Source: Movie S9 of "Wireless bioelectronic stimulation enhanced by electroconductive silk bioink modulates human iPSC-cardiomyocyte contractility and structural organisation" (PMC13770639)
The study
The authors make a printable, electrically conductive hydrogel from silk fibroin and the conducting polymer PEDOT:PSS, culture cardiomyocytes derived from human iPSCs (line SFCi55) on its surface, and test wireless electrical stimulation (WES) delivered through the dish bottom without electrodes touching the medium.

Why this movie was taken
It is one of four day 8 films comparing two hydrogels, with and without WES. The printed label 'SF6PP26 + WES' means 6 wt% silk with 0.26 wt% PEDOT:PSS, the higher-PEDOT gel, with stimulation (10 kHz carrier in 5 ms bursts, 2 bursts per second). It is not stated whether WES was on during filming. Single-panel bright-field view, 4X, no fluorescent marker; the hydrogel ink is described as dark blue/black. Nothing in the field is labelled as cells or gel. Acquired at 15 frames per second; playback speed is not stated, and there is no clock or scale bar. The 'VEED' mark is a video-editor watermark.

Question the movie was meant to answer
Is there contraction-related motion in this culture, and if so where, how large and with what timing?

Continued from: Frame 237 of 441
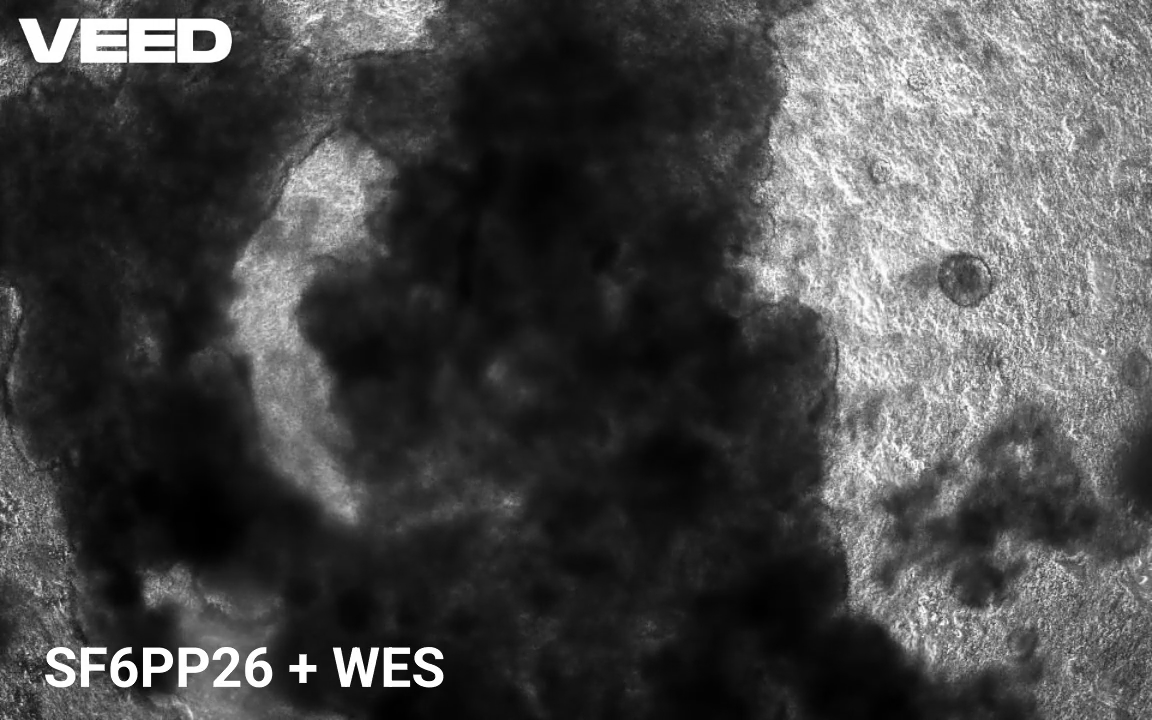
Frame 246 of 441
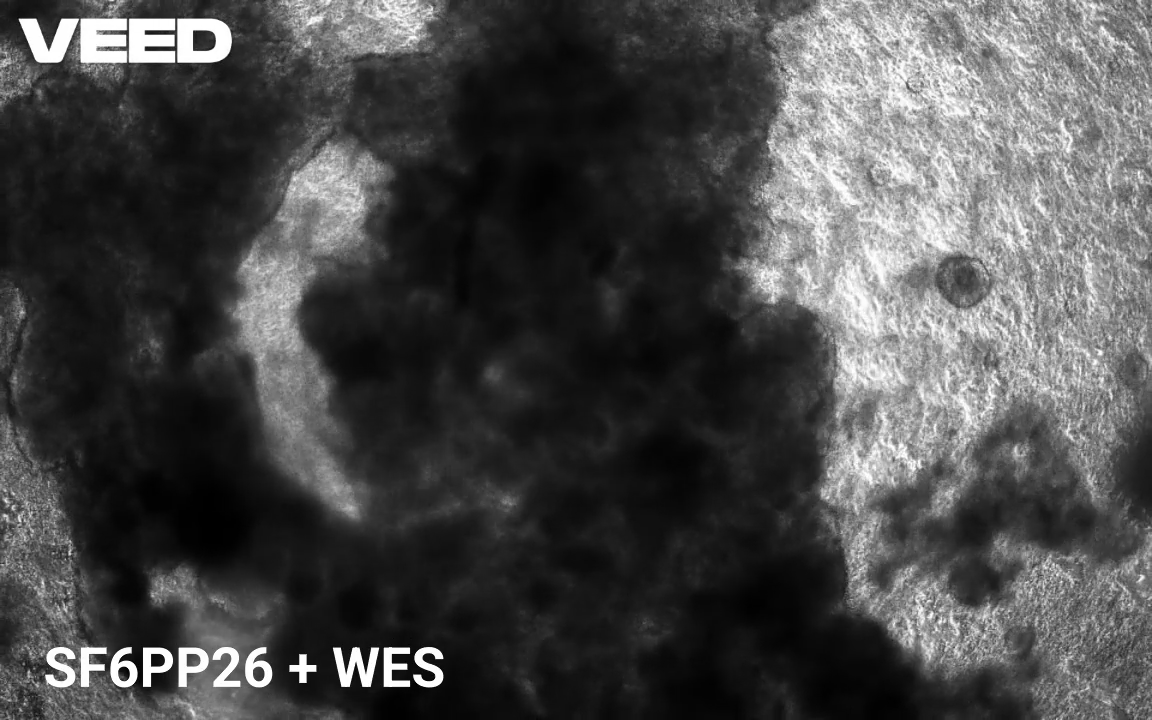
The culture contracts a third time, so the cardiomyocytes now show a recurring beat and not just a repeated event. The layer is still for about the first three frames; the next camera image catches the very start, with the rounded body moved by about 8% of its eventual shift, and the one after brings it to about 60%. The opaque tissue beyond the far gap is ahead, at about 20% in that first image, so shortening probably reaches or transmits to that side slightly sooner. Body and clumps move toward the mass, the gap's outer edge comes in from the other side, and the gap narrows. Each action potential probably recruits much the same coupled cells, with the source in or under the mass.

This onset comes about 1.44 s after the second at 15 images per second, some 3% longer than the first interval. That small difference fits a living pacemaker near 43 beats per minute and argues against one beat being copied in the clip. It spans nearly three burst periods, so beat-for-burst pacing is excluded. In other stem cell-derived cardiomyocytes, a week of 2 Hz conditioning left cells beating at about 2 Hz by themselves (PMC4735644), which is not what happens here.

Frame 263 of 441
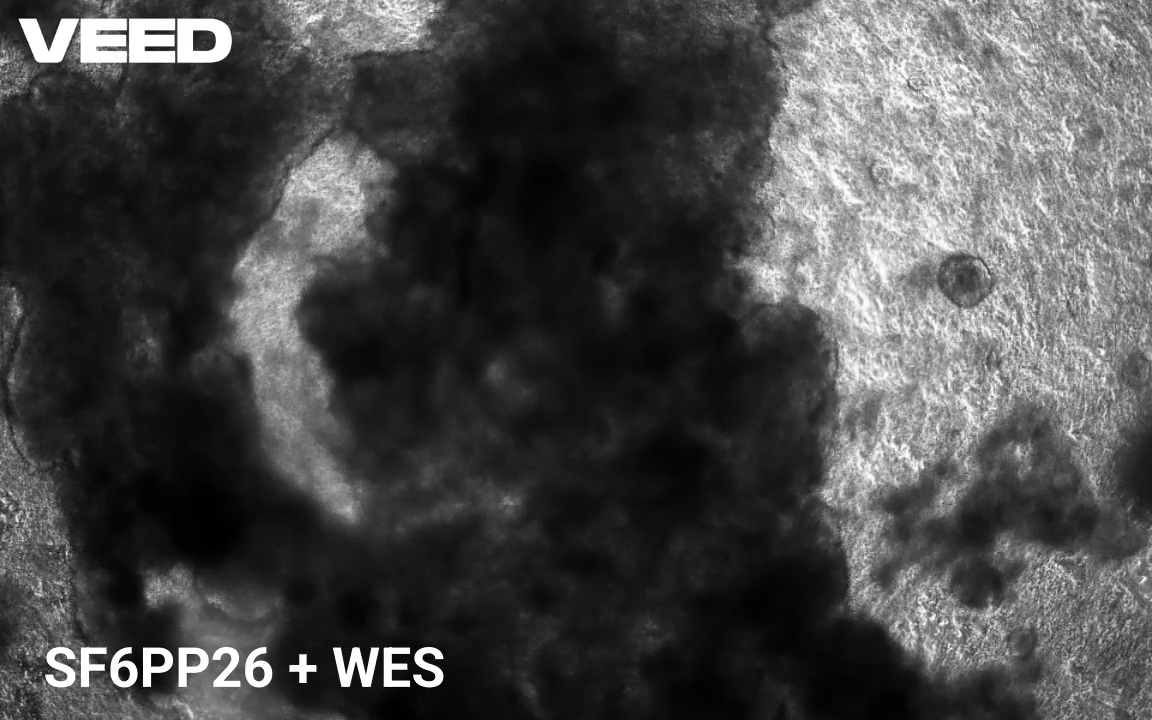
The culture reaches the peak of its third contraction and relaxes from it, repeating the sequence of the first two beats. The rounded body completes its shift toward the opaque mass in the first new camera image, gives back a little in the second, half in the third, and has undone about 80% by the end. The far gap's outer edge moves out over the same images, so the convergence is reversing on both sides. The textured layer stays blurred longest, with only partial return of fine grain, again suggesting later settling in depth. The standing streaks beside the mass remain.

Pull and release form a short, rounded pulse with no plateau. About 0.2 s separates half-pull from half-release at 15 images per second, so cross-bridges probably engage and detach within one brief calcium transient, the stretched layer and gel then recoiling.

The interval covers about 0.26 s, less than one 0.5 s burst period, so the absence of a second pull here does not test burst-by-burst pacing.

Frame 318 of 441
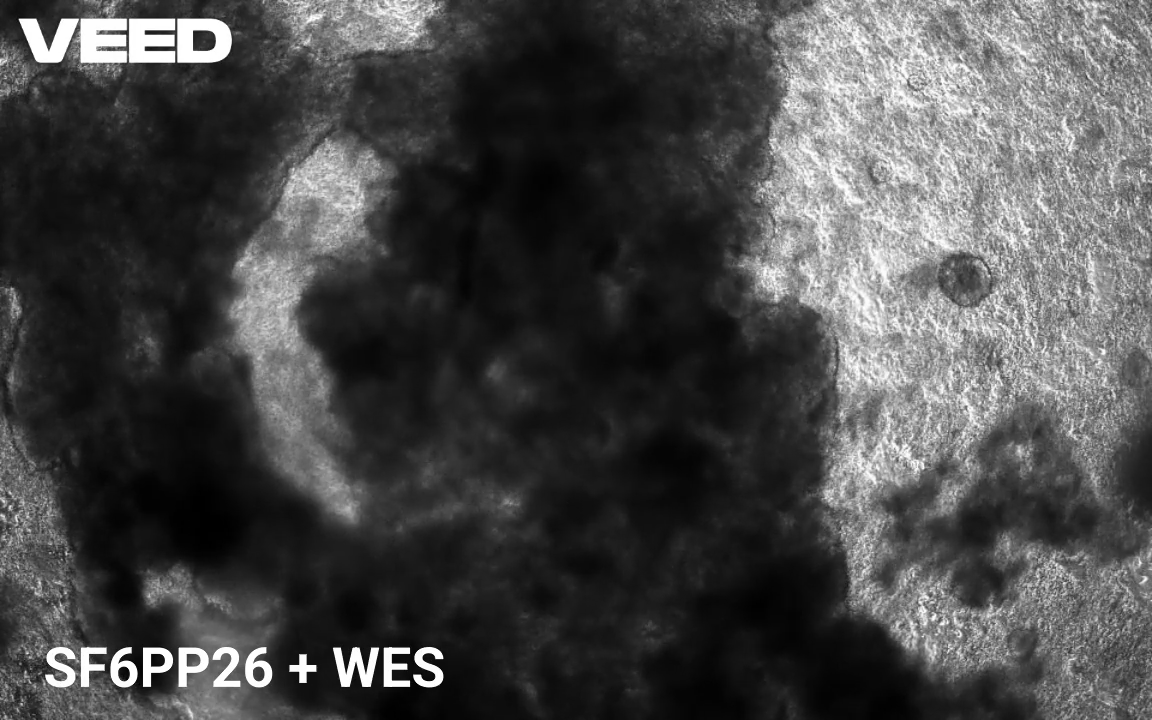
The culture finishes relaxing from its third beat and settles into the same diastole-like rest. Most of the sideways recoil was already over, and the last fifth of the rounded body's shift disappears within about three camera images. The textured layer regains fine grain and small ring-like features in it sharpen for roughly five images more, probably as the layer settles back in depth. After that the body, the dark clumps and the far gap hold still, with no new pull. Cross-bridges have probably detached as calcium fell, leaving the elastic layer and gel at the same resting position for a third time.

The interval covers about 0.9 s at 15 images per second, and the third onset is now about 1.2 s back. More than two burst periods since that onset again bring no comparable contraction. This matches the earlier rests, so a steady rhythm near 43 beats per minute predicts a fourth beat within about 0.2 s. Whether WES was on, and whether a small twitch hides in the opaque material, remain unknown.

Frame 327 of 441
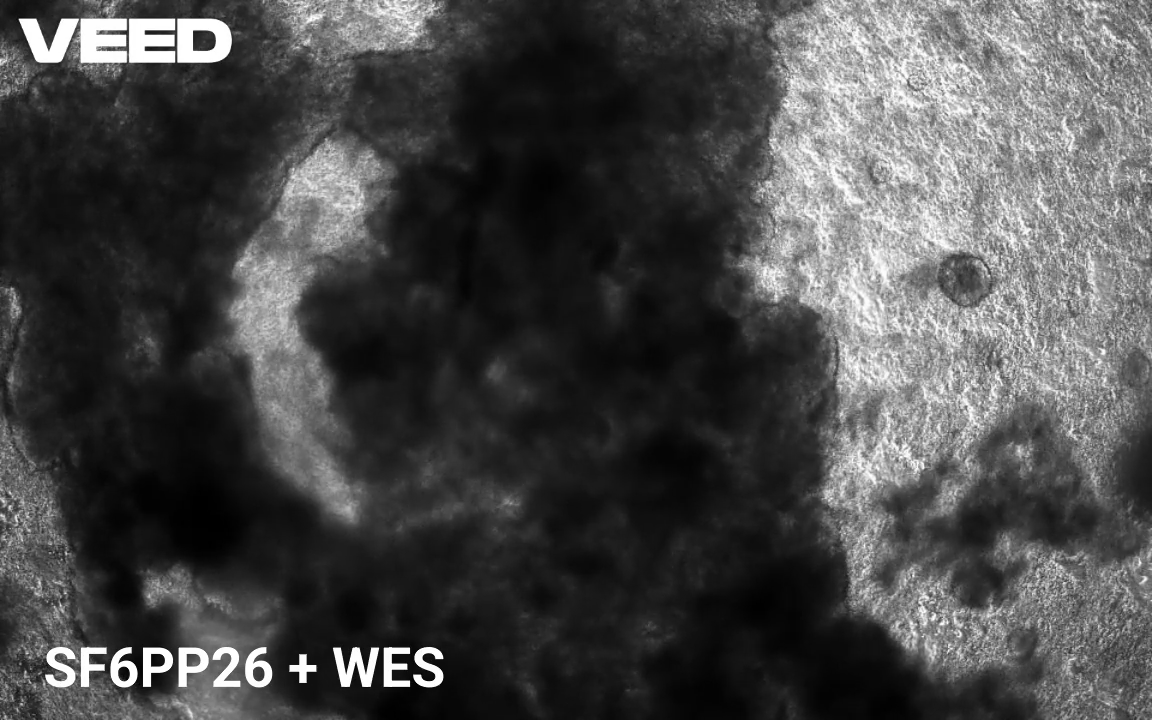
The culture remains in its diastole-like rest, with no fourth beat yet. The rounded body keeps its sharp rim and its distance from the opaque mass, the textured layer keeps its fine grain and standing streaks, and the far gap holds its edges. The late settling in depth seen earlier has therefore ended, and the layer and gel are at mechanical rest.

The interval lasts only about 0.14 s at 15 images per second. The third onset is now roughly 1.3 s back, just short of the two intervals of about 1.4 s measured so far, so a fourth beat is due almost immediately and its absence does not yet break the rhythm. Pacemaker-like cells are probably close to threshold, but voltage can rise without moving anything until calcium release engages cross-bridges.

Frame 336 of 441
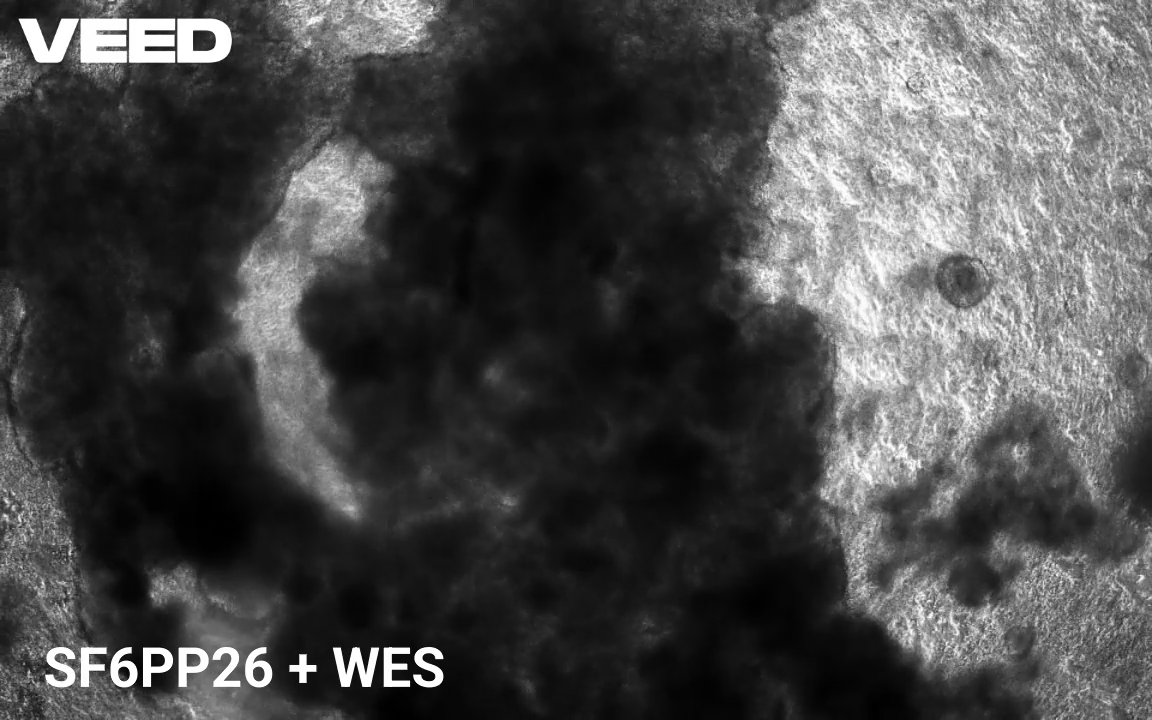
The culture starts its fourth beat, on schedule. The layer is quiet for about the first three frames, then the rounded body, the dark clumps and the edge of the opaque mass begin to move together, by about a tenth of their final shift. The next camera image brings the body to nearly two thirds, its rim softens, and the layer streaks and brightens beside the mass. The far gap's outer edge moves inward and leads slightly in proportion, while its inner edge hardly moves. Because the textured layer shifts almost as one piece while the mass itself shortens toward the gap, the pulling cells are probably in or under the mass and the layer and body are towed.

The body and the far gap's outer edge travel similar distances, so neither side is clearly less anchored.

This onset falls about 1.4 s after the third at 15 images per second, giving three nearly equal intervals and a stable pacemaker near 43 beats per minute. Capture of every third burst would need 1.5 s, so it does not fit unless the true camera rate was about 6% below the stated one. The pull is still building, and relaxation has not begun.

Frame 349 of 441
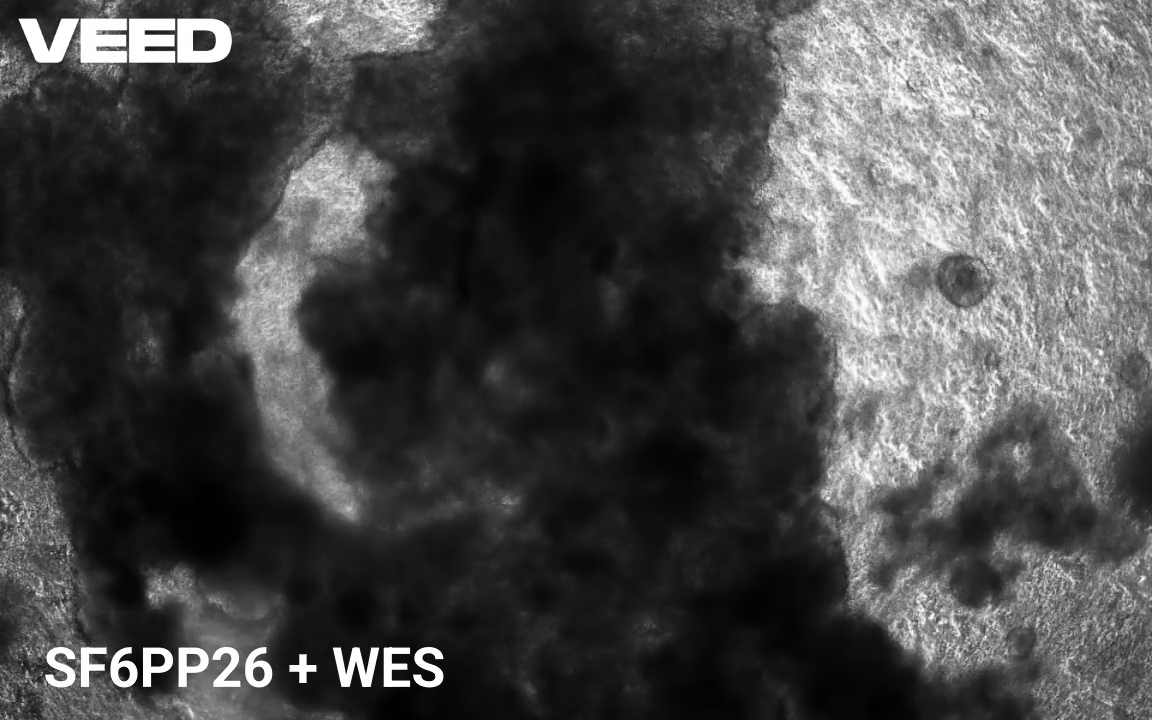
The culture completes its fourth pull and starts to relax, with the same time course as before. The rounded body first comes closer to the opaque mass, finishing its shift of about a tenth of its width, and its rim blurs further. It eases back slightly in the next camera image and has returned about halfway by the last. The far gap's outer edge moves out over the same images, so the convergence is reversing, while the fine grain of the layer is still almost fully lost. Position therefore recovers before focus.

Onset to half-release takes roughly 0.3 s at 15 images per second, with no sustained hold. Cross-bridges probably detach soon after peak as calcium falls, and elastic recoil of the layer and gel carries the body back. The peak shift matches the earlier three beats within about 5%, which argues against beat-to-beat weakening, though force is not measured. The interval is shorter than one burst period, so it adds nothing about pacing.

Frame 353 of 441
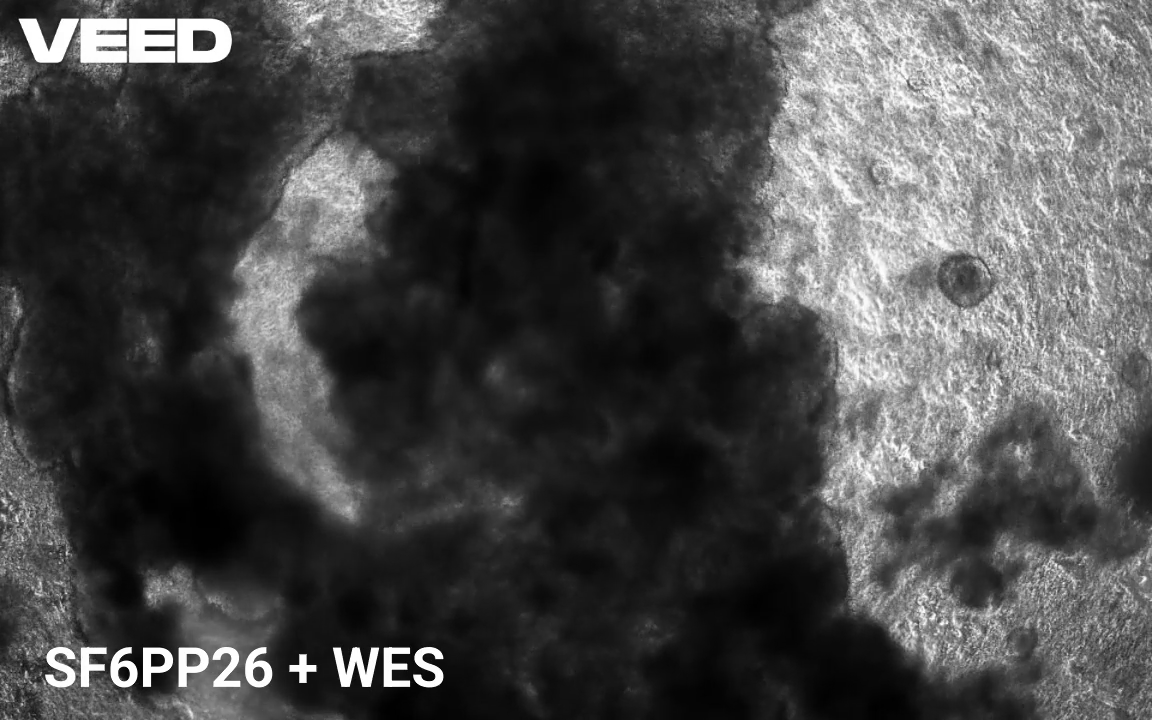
The culture relaxes further from its fourth beat, mainly by sideways recoil. In one camera image the rounded body moves away from the opaque mass by about a third of its peak shift, leaving only about 15% of the displacement. The dark clumps and the edge of the mass go with it, and the far gap's outer edge is almost home. The body's rim and the layer's grain sharpen at the same time but are only about half recovered, and small ring-like features begin to reappear in the textured layer, so settling in depth trails behind.

Falling calcium is probably letting the remaining cross-bridges detach, so tension drops and the layer recoils, then sinks or flattens back onto the gel. Such a depth component would be expected if cells in or under the thick mass tilt or lift the attached layer as they pull on it.

The whole change is a single step because the film holds each camera image for several frames; it adds nothing about pacing.

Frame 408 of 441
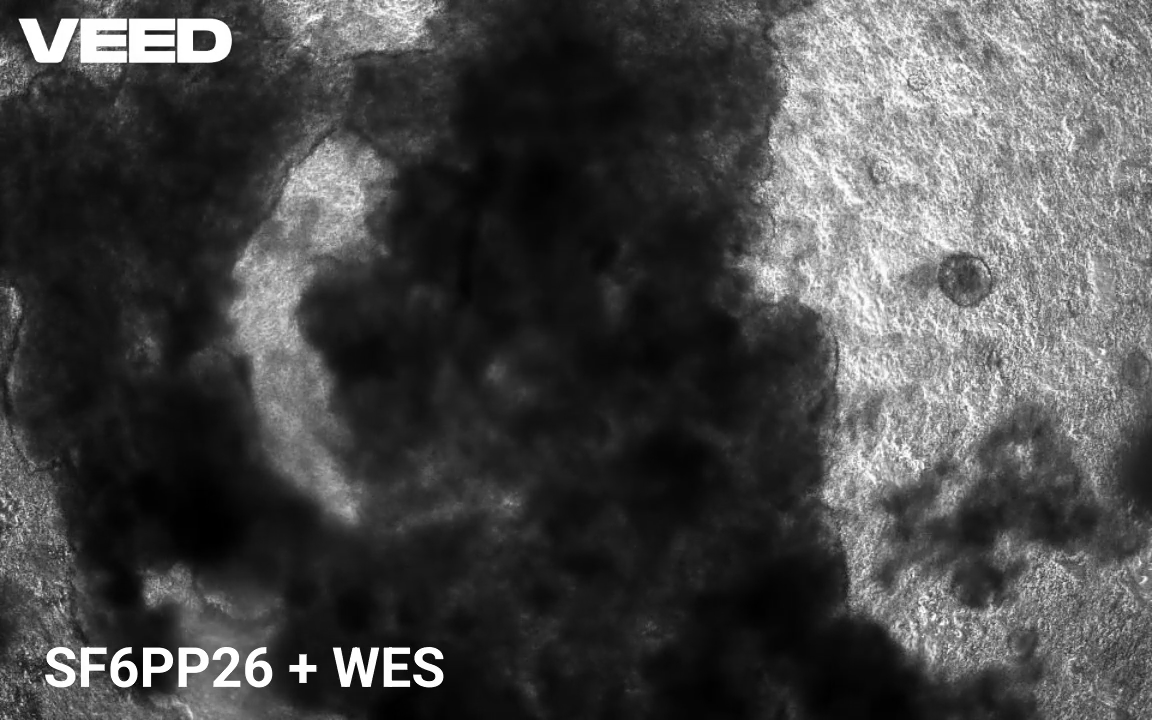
The culture has finished its fourth beat and is back in its diastole-like rest. The last small sideways shift of the rounded body disappears in about two camera images; the textured layer continues to regain fine grain for longer and then stops changing. The body, the dark clumps and the far gap then hold their places. The sideways movement lasts about 0.5 s from onset at 15 images per second, a third of each 1.4 s cycle, while full return of focus takes roughly 0.8 to 0.9 s.

The layer and gel have now recoiled to the same rest position four times. No small pull appears during this pause. In cardiomyocytes generally, calcium overload can cause such aftercontractions, and none larger than about 1% of the body's width is visible here.

More than two burst periods since onset pass without a comparable contraction. The fourth onset is roughly 1.2 s back, so a regular rhythm predicts a fifth beat within about 0.2 s.

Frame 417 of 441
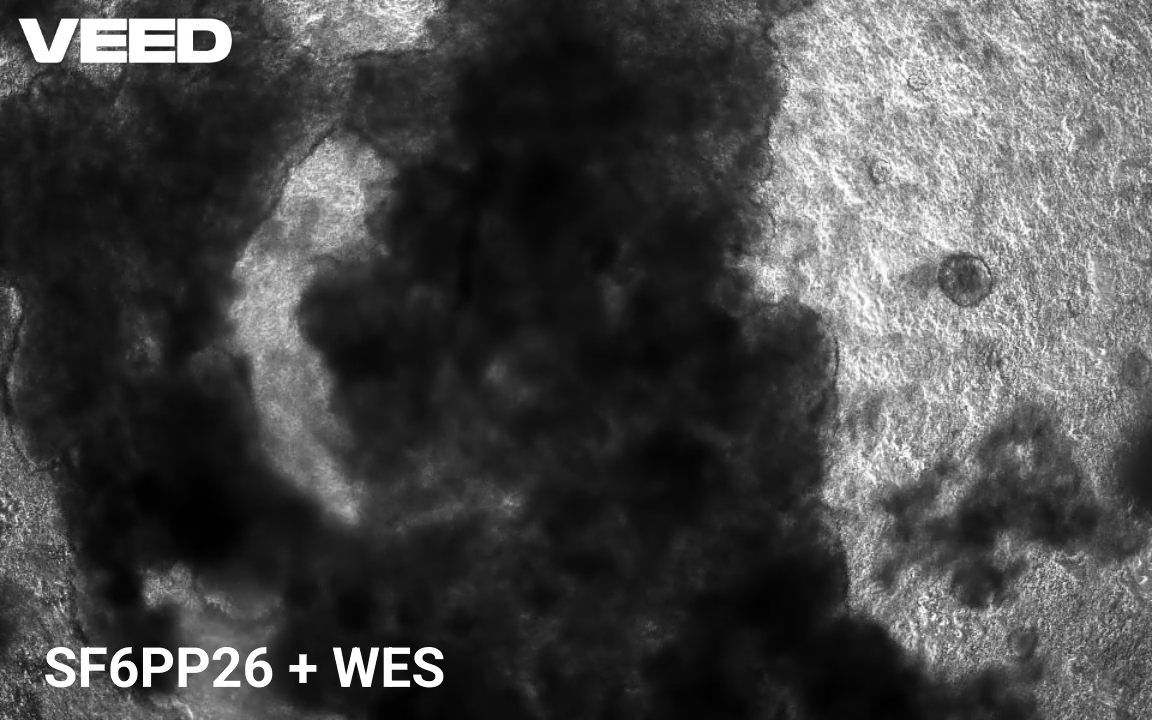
The culture stays in its diastole-like rest, and no fifth beat has begun. The rounded body keeps its sharp rim and its distance from the opaque mass, the textured layer keeps its fine grain and standing streaks, and the far gap holds its edges. The settling in depth that followed the fourth beat is therefore over.

The interval lasts only about 0.14 s at 15 images per second, less than a third of one 2 Hz burst period. The fourth onset is now about 1.3 s back, just short of the three intervals of roughly 1.4 s measured so far, so this silence is what a steady rhythm predicts and a fifth beat is due almost at once. Pacemaker-like cells are probably close to threshold, but neither voltage nor calcium is imaged.

